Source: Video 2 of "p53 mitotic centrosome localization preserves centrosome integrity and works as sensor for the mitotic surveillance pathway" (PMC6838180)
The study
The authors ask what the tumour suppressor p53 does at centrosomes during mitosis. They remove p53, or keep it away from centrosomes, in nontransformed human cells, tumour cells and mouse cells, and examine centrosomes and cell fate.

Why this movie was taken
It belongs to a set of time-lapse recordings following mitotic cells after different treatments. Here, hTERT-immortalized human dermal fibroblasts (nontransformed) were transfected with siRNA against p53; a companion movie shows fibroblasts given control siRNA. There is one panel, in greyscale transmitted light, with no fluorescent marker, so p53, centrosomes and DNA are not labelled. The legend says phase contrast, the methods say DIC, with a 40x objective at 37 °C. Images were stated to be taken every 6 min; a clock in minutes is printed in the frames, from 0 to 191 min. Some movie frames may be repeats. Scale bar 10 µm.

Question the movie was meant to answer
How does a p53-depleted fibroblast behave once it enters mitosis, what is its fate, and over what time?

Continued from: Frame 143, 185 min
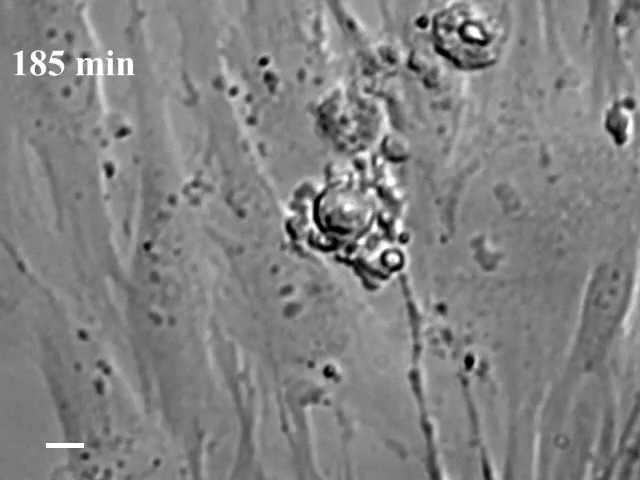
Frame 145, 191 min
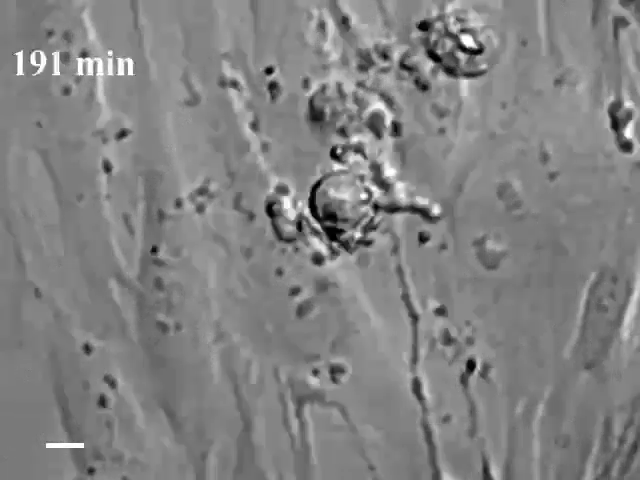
The dying fibroblast is still rearranging its remains about 47 minutes after collapse, now spreading fragments outward. The flank cluster that had been hugging the core sits a few µm away on a strand, and a knobbly arm about 17 µm long projects from the opposite side. The earlier inward contraction was therefore not sustained. Some apoptotic cells extend beaded membrane protrusions that shed bodies (PMC4490561, in monocytes); this arm could be one, or a chain of existing blebs swung outward, as the ring-like body and lower lobes have left their places.

The neighbour's thin process can be followed to just below the arm's base, without a cup. The migrating neighbour's nucleus now lies just below the corpse, about 27 µm from where it was at 138 min, with a clearer thin edge ahead of it, so surviving cells are moving into the vacated ground. The core keeps a sharp border at about 16 µm, so gross lysis is still not apparent.

By the final time point, this p53-depleted fibroblast has spent roughly 130 minutes rounded, probably in mitosis, then died without visible division. The companion control cell divided about 50 minutes after it began to round, but attribution to p53 loss needs more cells.

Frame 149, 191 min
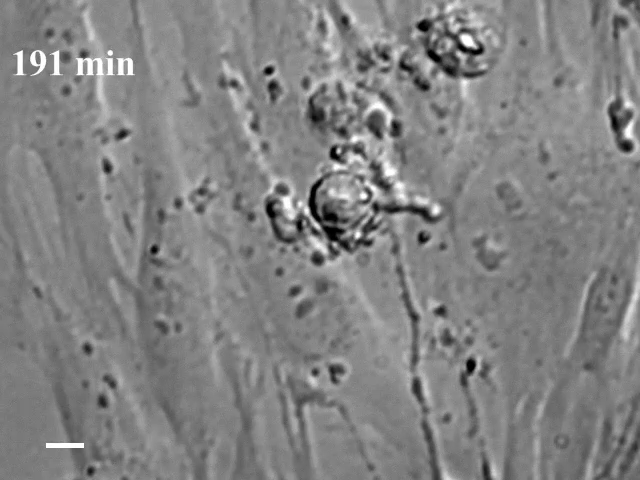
The dying fibroblast shows no change here: the clock still reads 191 min and this is the same recorded moment with less compression, so the stillness does not mean the remnant has stopped moving.

The clearer view slightly favours one reading of the projecting arm. It has a nearly continuous shaft ending in a knob about 3-4 µm wide, more like an apoptotic protrusion than a loose row of blebs, although fused blebs could look the same. The knob has not visibly separated, so shedding is unproven. The core's sharp edge persists, which argues against gross lysis but does not show that the membrane is sealed.

The neighbour's process reaches just below the arm's base, so contact is possible, but no membrane cup is visible. Most nearby fibroblasts remain spread, which argues against general culture collapse. Other rounded, refractile bodies do share the field, including lumpy ones visible since the start, so this may not be the only cell to have died here; why those rounded is unknown.

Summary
A dividing fibroblast must loosen its adhesions, round up and build a bipolar spindle, while the assembly checkpoint blocks anaphase until every kinetochore is attached. In this movie, one spread fibroblast treated with p53 siRNA began rounding at about 12 min, was compact by 24 min and nearly spherical by 48 min, still tethered by thin strands. It then stayed about 24 µm wide until 138 min without elongating, furrowing or respreading, most likely because the checkpoint remained active. A plate-like band crossed the cell from about 54 to 84 min, then weakened and was lost by 114-120 min. From 84 min larger blebs formed and healed around its cortex.

Between 138 and 144 min the sphere collapsed. By 150 min blebs surrounded a dense remnant, and by 162 min the cell was breaking up, which fits apoptosis directly from mitosis. Its core shrank to about 16 µm and kept a sharp edge to 191 min while surrounding blebs and protrusions rearranged. Most neighbouring fibroblasts stayed spread, but one beside the corpse drew its process into a thin cord that probably snapped, and another migrated to the ground below the corpse.

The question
The movie answers partly. It shows the fate of one cell fairly clearly: rounding (12-48 min), roughly 130 minutes rounded without division (the 120 min frame is typical), collapse by 144 min, and blebbing and fragmentation from 150 min onward (168-191 min). Death during prolonged mitosis is therefore the best reading. In the companion control movie, a fibroblast formed a similar band, split into two daughters about 50 min after it began to round, and the daughters respread. The p53-depleted cell was thus slower as well as having a different fate.

It does not show the cause. Mitotic stage, checkpoint activity, caspase activation, centrosome integrity and p53 depletion are not visible, and this is one cell against one control cell. Centrosome fragmentation after p53 loss could produce such an arrest, but this movie cannot demonstrate it. Entry time is uncertain by at least one 6 min interval.

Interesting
1. The arrested cell formed and healed blebs of about 5-10 µm for nearly an hour before collapse (84-138 min). Its cortex may have been weakening, perhaps through early, sublethal caspase activity. The blebs are clear; the cause is a guess. Myosin II and caspase reporters, with and without a caspase inhibitor, would test it.

2. A band like the control's metaphase plate crossed the cell at 54-84 min, lost nearly half its contrast by 90-96 min and did not clearly return. Chromosomes may have aligned and then scattered, as spindle poles failed or sister cohesion gave way, which happens in other cells held in metaphase (PMC3149067). A plate turned face-on would look similar. Confidence that it was a plate is moderate, and its cause of loss is unknown. Imaging H2B together with centrin and pericentrin in three dimensions would distinguish these.

3. Two neighbours changed around the corpse. A process beside it narrowed from about 6 to 3 µm between 144 and 162 min, was club-ended at 168 min, then thin and beaded at 180-191 min. On the other side a fibroblast's nucleus moved about 27 µm between 138 and 191 min to lie below the corpse, but it was already moving before the death. No engulfing cup was visible. The movements are fairly certain, their meaning is not. Differential membrane labels and a phosphatidylserine block would test whether either responds to the dying cell.

